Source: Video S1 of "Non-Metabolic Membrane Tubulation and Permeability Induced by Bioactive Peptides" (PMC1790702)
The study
The authors compare six basic peptides differing in size, charge and amphipathicity (penetratin, R9, RW9, RW16, RL16 and substance P) for their effects on model lipid membranes and cultured cells.

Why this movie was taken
It belongs to the giant unilamellar vesicle (GUV) experiments, and shows the peptide R9 (nine arginines, a non-amphipathic cell-penetrating peptide). GUVs are cell-free lipid vesicles, 10 to 100 µm across, made of egg phosphatidylcholine/phosphatidylglycerol (9/1) by electroformation on platinum electrodes in 0.5 mM HEPES, pH 7.4. By the methods, 2.5 µl of 50 µM peptide was added near the electrodes in 2 ml of buffer, at 25°C, with no energy source. The view is a single greyscale panel, apparently phase contrast as in the matching figure, on an inverted microscope with a CCD camera; there is no fluorescent marker. A large vesicle fills most of the field, with smaller ones at the left edge. The movie has 24 frames; frame interval, time of peptide addition and scale are not given.

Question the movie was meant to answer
Does the shape or internal appearance of the vesicle change over time with R9, and if so how and where?

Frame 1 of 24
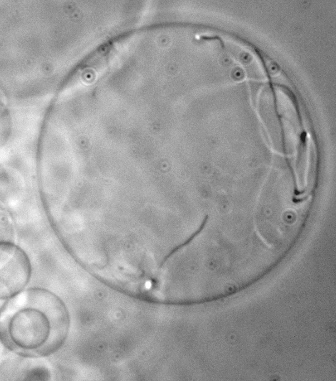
The system is a cell-free membrane: a giant vesicle whose fluid envelope of phosphatidylcholine, with about one lipid in ten the anionic phosphatidylglycerol, encloses buffer. With no cytoskeleton, proteins or ATP, its shape depends on membrane tension, bending stiffness, any area difference between the two leaflets, and the volume it holds. R9 should be drawn electrostatically to phosphatidylglycerol. The experiment asks whether that binding alone can remodel the bilayer, for example by crowding or condensing the outer leaflet or making membranes adhere, as a physical route into cells would require.

At present the large vesicle is intact and nearly circular, with a smooth, continuous contour that suggests a membrane under some tension. It is not empty, however. Long, flexible threads lie within its outline, several looping beside one flank and another rising from a compact knot near the opposite lower edge. They are probably lipid tubes or strands, switching between dark and bright as they cross the focal plane; one image cannot show whether all are in the lumen or some lie on the surface. Because electroformation can leave such structures, as it leaves the nested vesicle in a neighbour, and the time of peptide addition is unknown, they cannot yet be credited to R9. New or lengthening threads would strengthen that case.

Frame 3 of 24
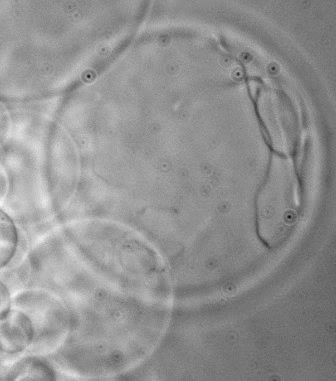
The vesicle shows no clear remodelling over this interval; most of the apparent change is a shift in focal depth, since its rim blurs while threads at another height sharpen. The strands along the flank that were pale now look dark, yet follow nearly the same path, including the long bend down toward the lower rim. They are therefore existing structures, not newly grown ones. That persistence fits strands tethered to the envelope or to each other, since free lipid tubes should writhe thermally, although a short frame interval would look the same.

The lipid spans depth: the thread from the lower knot fades as the flank strands become distinct, and a much finer, curled thread comes into view beside the knot. Thin threads are thus present from the start, which matters when later ones are weighed as a response to R9. Depth alone does not separate lumen from surface. The large vesicle overlapping the lower side probably also lies at another height, so its appearance is not evidence of adhesion or fusion. The envelope still looks round and closed, with no sign of bursting or collapse, and an R9 effect remains unproven.

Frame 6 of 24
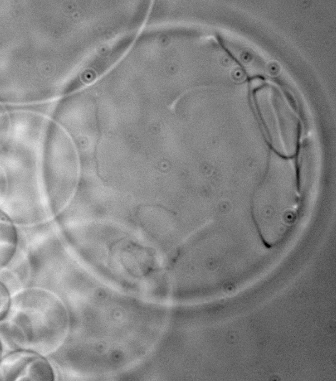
The vesicle still shows no shape change, but moving the focus through it and back reveals more internal lipid than first appeared. The flank loops lie well inside the rim, but the rim is thick and blurred at this depth, so their position alone does not tell lumen from surface. One strand runs up to the envelope, suggesting continuity or attachment there.

A branch from the flank loops reaches toward the vesicle's centre and ends in a thickened tip, perhaps a bulge or folded lipid. It was already faintly present earlier, so it came into focus rather than growing. Finer threads also show up near the lower knot and, as one long thread, on the side opposite the loops.

When the focus reaches the neighbouring vesicles, those whose walls are sharp show no comparable threads in the part seen. Internal lipid therefore differs from vesicle to vesicle, whether left over from preparation or made at different times.

The envelope stays round and closed. If R9 is driving tubes inward, the membrane must supply the area from excess or folded lipid, but tubes left over from electroformation would look the same here.

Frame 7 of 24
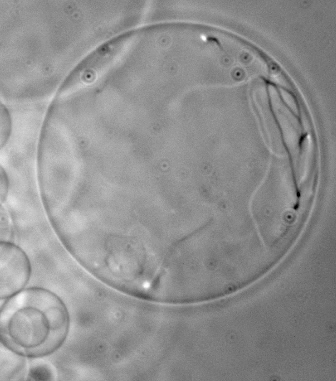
The vesicle's lumen holds real lipid strands at several depths, and this focal plane gives the best evidence so far. The envelope is now sharp, thin and nearly circular, so the focus lies close to its equator, and strands sharp at this height well inside the rim must be in the lumen.

The long flank strand that was dark has turned pale along the same course, and other strands in the loops have swapped contrast in place: different depths, not growth. Compact bright or dark lumps, near the rim at the top, the flank and the lower knot, probably mark folded lipid or strands seen steeply tilted.

The overlapping vesicle has faded from view while the large envelope is unbroken, so it lay at another height rather than fusing. Nested vesicles in the neighbour show that internal membrane is common in this preparation, so R9 still cannot be credited with the strands.

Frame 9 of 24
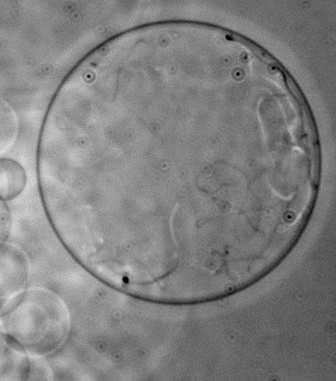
The lipid inside the vesicle is mobile, and this is the first displacement that focus alone does not explain. The lower knot slides along the rim with its thread attached, and that thread swings from rising toward the centre to curving beside the envelope. The upper lump stays put at first, then shifts toward the strand-bearing flank. Over the whole interval both travel about 10° round the rim in the same sense, the knot mostly in the first step and the lump in the second. The membrane or the lumenal fluid may therefore be turning slowly as a whole, with the lumps lagging or slipping in the fluid bilayer; thermal motion or convection acting on each separately is also possible.

Fine, tangled threads now show in the lumen beside the flank strands. They may be new tubes, as R9-driven inward tubulation would predict, but the focus has also moved, blurring the neighbours, so they could have been there before. The envelope keeps its size and round shape, so no large loss of membrane or volume is evident.

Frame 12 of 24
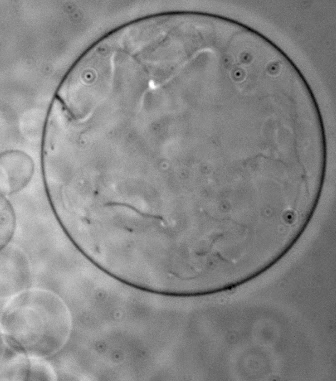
The vesicle's internal lipid is rearranging on a large scale while its envelope stays closed. Little changes at first; then the flank loops spread out and largely leave, and long strands appear in the upper lumen, where they later meet at a bright node. The threads bend into quite different curves, as flexible tubes would, though their identities cannot be followed across so large a step. Lumenal flow, rotation or strands sliding along the fluid bilayer could all redistribute them.

One strand projects inward from the rim opposite the former flank loops in both later frames, first pale and then dark. Rim and strand are sharp together at the end, supporting contact with the envelope and perhaps attachment. It could be an R9-driven inward tube, but an existing strand could equally have moved into view.

The vesicle drifts without a measurable change in diameter. Thin tubes need little membrane, so this does not exclude tubulation.

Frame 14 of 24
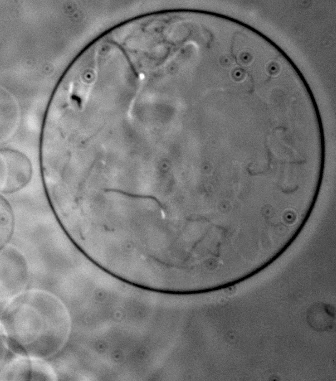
The lumenal lipid strands are now bending and shifting slowly enough to follow individually, so this interval shows existing strands changing shape more clearly than it shows growth. The strand in the lower lumen goes from wavy to arched to kinked with little change in visible length, as a flexible tube would under thermal bending or gentle flow.

The strand that met the rim at frame 12 now shows a gap from the still-sharp envelope, then folds into a compact dark kink. Its contact was either temporary or only apparent, although an out-of-focus link could remain. From that kink a pale run climbs to an arch just under the upper rim and turns dark as it descends to the bright node, so these pieces are probably one long filament crossing several depths. The node itself is then likely a steeply tilted stretch rather than a junction.

Fine threads become more distinct near the top, along the opposite flank and below. Inward tubulation by R9 would look like this, but many were faintly present already and the rim has also gained contrast, so focus may explain much of it. The envelope stays round, with unchanged diameter.

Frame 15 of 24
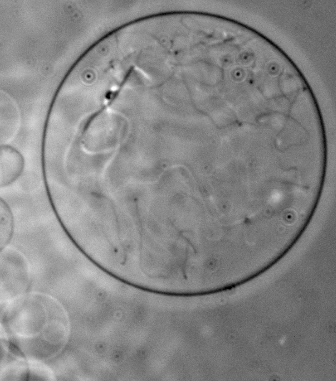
The vesicle's internal lipid has rearranged much more in this single step than over the previous two, and lumenal strands are now spread more widely. Wavy threads cross the centre, branch or overlap through the upper and opposite flank, and hang in the lower lumen, where fewer were visible before. With the envelope fairly sharp in both frames, this is stronger support for added tubes than earlier steps gave. Still, the rim's fainter contrast suggests a small focal shift, and no thread is seen growing out of the envelope.

The compact kink near the flank has probably moved inward; a similar lump now sits beside a straight strand, from which pale loops appear to continue. Overlap and true junctions cannot be separated here.

If R9 is responsible, it may condense the outer leaflet by neutralising phosphatidylglycerol, favouring inward curvature. Flow bringing existing tubes into focus remains possible. The envelope stays closed with unchanged diameter, and the thickening on its lower rim is the vesicle drifting over fixed dirt.

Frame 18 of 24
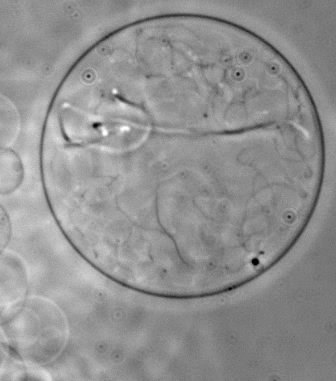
The vesicle now seems to hold two kinds of lumenal lipid: a thick, high-contrast strand and a spreading background of fine threads. The rearrangement is abrupt at first, when the thick strand comes to span the lumen, reaching the opposite rim. It then deforms gradually: a spur bends into a loop, the flank end takes on sharp corners and paired dark and bright spots, as loops tilted steeply through the focal plane would, and the middle straightens as its far end appears short of the rim. Such bending without breakage suits a multilamellar tube or bundle, possibly left from electroformation. A strand of intermediate contrast bends across the lower lumen.

The fine threads bear more on R9. They appear through both halves of the lumen and persist over several frames, strengthening the case for added inward tubes, although none is seen emerging and the focus still varies. The dense lump near the lower rim is probably the earlier pale spot, now in focus; it keeps its compact, round form, has threads ending close to it, and travels about 30° along the rim, so it may be a globule of folded lipid carried by a turning membrane or lumen. The envelope stays closed, round and unchanged in diameter, so any response to R9 is internal rather than lytic.

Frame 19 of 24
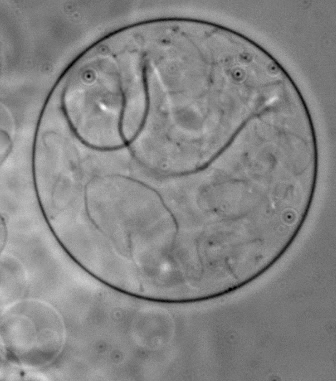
The thick lumenal strand has swung into smooth, open loops, so it is one or more long flexible filaments rather than a clump. Its run across the lumen now sags into an arc, and near the flank a broad loop crosses another stretch. Both courses continue past the darker crossing, which suggests overlap more than a junction. Much of the extra visible length probably comes from loops turning into the focal plane, so it need not be growth.

This strand bends more gently than many of the fine threads and shows no obvious beading. Bending stiffness rises with tube radius and number of bilayers, so a wider or multilamellar tube remains plausible. Thermal motion and flow could reshape it without R9. The dense lump, now probably the pale defocused spot, has swung about 40° further round the lower rim while the strand's far end moved the other way, so the contents do not turn as one rigid body.

Fine threads stay widespread and some now curl. The large lower loop is probably the intermediate strand of frame 18 opened out, not a new tube. That persistence still fits inward tubulation, though none visibly emerges from the envelope, which drifts but stays closed and round with unchanged diameter.

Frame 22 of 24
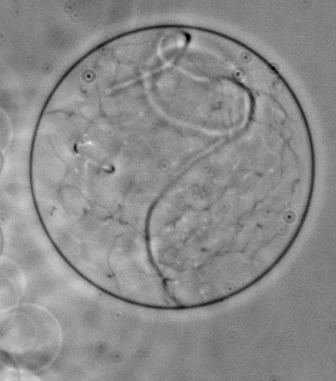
The vesicle's thick strand first bends slowly, then is reorganised in the last step. Initially its loops keep their crossing while the long run flattens and its far end sweeps down along the flank. A dark stretch then turns through a hook into a pale one, so both are probably one filament passing through different depths. Finally a large loop occupies the upper lumen and a long S-shaped run reaches the lower rim. Strand and rim are sharp together there, which suggests contact, perhaps attachment. Lumenal flow or rotation would account for such a change, but the time between frames is unknown, so its size does not give its speed.

The pale lump near the lower rim passes out of view, leaving thread-like segments there. Having stayed compact and round over several frames while the strands around it changed, it was more likely a lipid globule than a strand seen end-on.

Fine, kinked threads, some apparently branching, become denser in the half opposite the former loops. Their persistence with the envelope in focus favours added inward tubes, as R9 condensing the outer leaflet could produce, though none is seen emerging. Threads look sparser in the upper and central lumen at the end than one frame before, where the rim also has less contrast, so focus still affects the count. The envelope stays closed, round and unchanged in diameter.

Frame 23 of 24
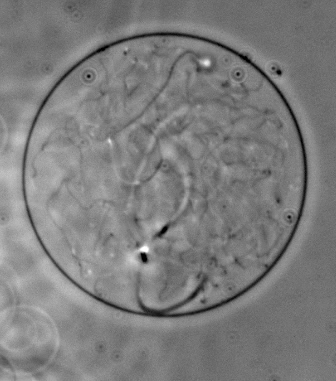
The vesicle's fine lipid threads now fill nearly the whole lumen, including the upper and central regions that looked sparse a frame ago, while the half that was already dense stays so. The thread length in focus is about a fifth greater than at frame 22, but the rim is also slightly crisper and frame 21 showed nearly as much, so this looks like part of a gradual rise, with a focal dip at frame 22, rather than a burst. Added inward tubes become more likely with that rise. R9 binding phosphatidylglycerol could drive this, but no thread is caught emerging and flow may have carried others into focus.

The thick strand is again rearranged: its S-shaped run is gone, and a stretch now curves in a U along the lower rim and turns back into the lumen. The contact at frame 22 was therefore probably not a fixed end attachment. The strand is more likely a stiffer filament confined by the envelope, which shows no dent. Intense dark and bright spots along its apparent course are probably segments tilting steeply through the focal plane, although folded lipid is possible.

The envelope drifts but stays closed, round and unchanged in diameter.

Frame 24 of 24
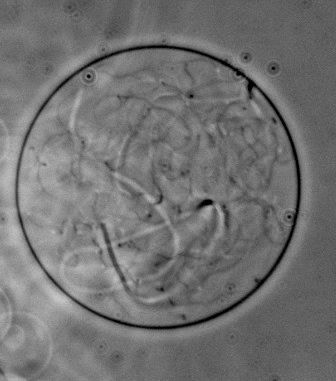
The vesicle ends the movie with a dense lumenal network of lipid tubes inside a closed, round envelope of unchanged diameter. Fine threads again occupy most of the lumen and now trace longer, clearer curves, with tight loops beside one flank, while the rim stays sharp. The dense threads of frame 23 were therefore not a one-frame effect of flow. At a similar rim contrast, the fine-thread length in focus is about four times that of frames 11–12.

The thick strand has again been redrawn into a dark run bending into a pale one, a long pale curve and a sharp hook. The paired intense spots are gone and a dark one sits at the new hook, supporting steep tilt over folded lipid. A dark lump newly meets the upper rim where a pale strand leads inward, perhaps an attachment.

Inward tubulation is the likeliest reading of this rise: basic peptides are reported to draw narrow tubes into vesicles of this same lipid mix (PMC2276244), without energy or proteins. Yet fresh electroformed phosphatidylcholine/phosphatidylglycerol vesicles can carry inward tubes without any peptide, and these lengthen when the vesicle is slowly deflated (PMC6081385). Tube birth was never seen, so R9 as the cause remains inferred.

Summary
A giant phosphatidylcholine/phosphatidylglycerol vesicle has no cytoskeleton or energy source, so its shape depends on tension, bending stiffness, leaflet asymmetry and volume. R9 should bind the anionic phosphatidylglycerol from outside. Times are frame numbers only, and steps may be uneven: the clock in the same study's penetratin movie advances by anything from under 1 s to about 14 s per frame.

In frames 1–7 lipid strands already lay inside the vesicle, mostly along one flank, with a few fine threads near a lower knot and on the opposite side; focus explained most apparent change. Between frames 7 and 12 the lumenal lipid moved and redistributed, and a fine tangle showed beside the flank. From frame 13 fine threads appeared at several sites and rose, unevenly, to fill most of the lumen by frames 23–24. A thick, flexible filament, traceable in frames 12–14 and spanning the lumen from frame 16, was repeatedly bent and reoriented. Compact lumps near the rim travelled round it in one sense (about 75° over frames 15–20), so slow circulation of membrane or lumen probably moves the contents.

The envelope stayed closed and round, its radius constant to about 0.3% from frame 8. The likeliest process is inward tubulation, possibly because bound R9 neutralises and condenses the outer leaflet.

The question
Partly answered. The vesicle's outline does not change, but its lumen does: it goes from a few strands, mostly near one flank (frames 1 and 7), through scattered fine threads (frames 14–19), to a dense network across most of the interior (frames 23–24). At similar rim contrast, the fine-thread length in focus is about three times greater in frame 23 and four times greater in frame 24 than in frames 11–12. This counts threads in one focal plane, so the total growth is uncertain, and frames 1–7 differ too much in focus to compare.

The movie does not show a tube emerging from the envelope, and strands were present in frame 1. Basic peptides are reported to draw narrow tubes into vesicles of this mix (PMC2276244), but fresh electroformed phosphatidylcholine/phosphatidylglycerol vesicles carry inward tubes without peptide, which lengthen on slow deflation (PMC6081385). The penetratin movie's vesicle shows no threads in its first 11 frames, so threads are not inevitable, but that is not a peptide-free control. Without one, or an addition time, attributing the change to R9 is inference.

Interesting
1. The lumen holds a thick, smoothly curving strand alongside finer, kinked threads (frames 19 and 24). The thick strand could be a multilamellar tube or bundle left from electroformation, and the fine threads R9-induced tubes. A strand of intermediate contrast (frames 16–21) means the classes may grade into each other, and their origins are unsure. Electron cryotomography, or membrane dye intensity per unit length, with and without R9, would test this.

2. The envelope keeps its diameter as threads accumulate. Thin tubes may need only a few per cent of its area, or may draw on folded lipid or existing strands; slow loss of water could also free area. The constancy is solid, its source unknown. Micropipette aspiration during R9 addition would measure spare area and tension.

3. A dark lump meets the upper rim where a strand leads inward (frame 24). It could be a tube neck, leaving the tube's interior open to the outside, or chance contact. I have low confidence in attachment. An external water-soluble dye would fill open tubes, and photobleaching a membrane dye would reveal lipid continuity.

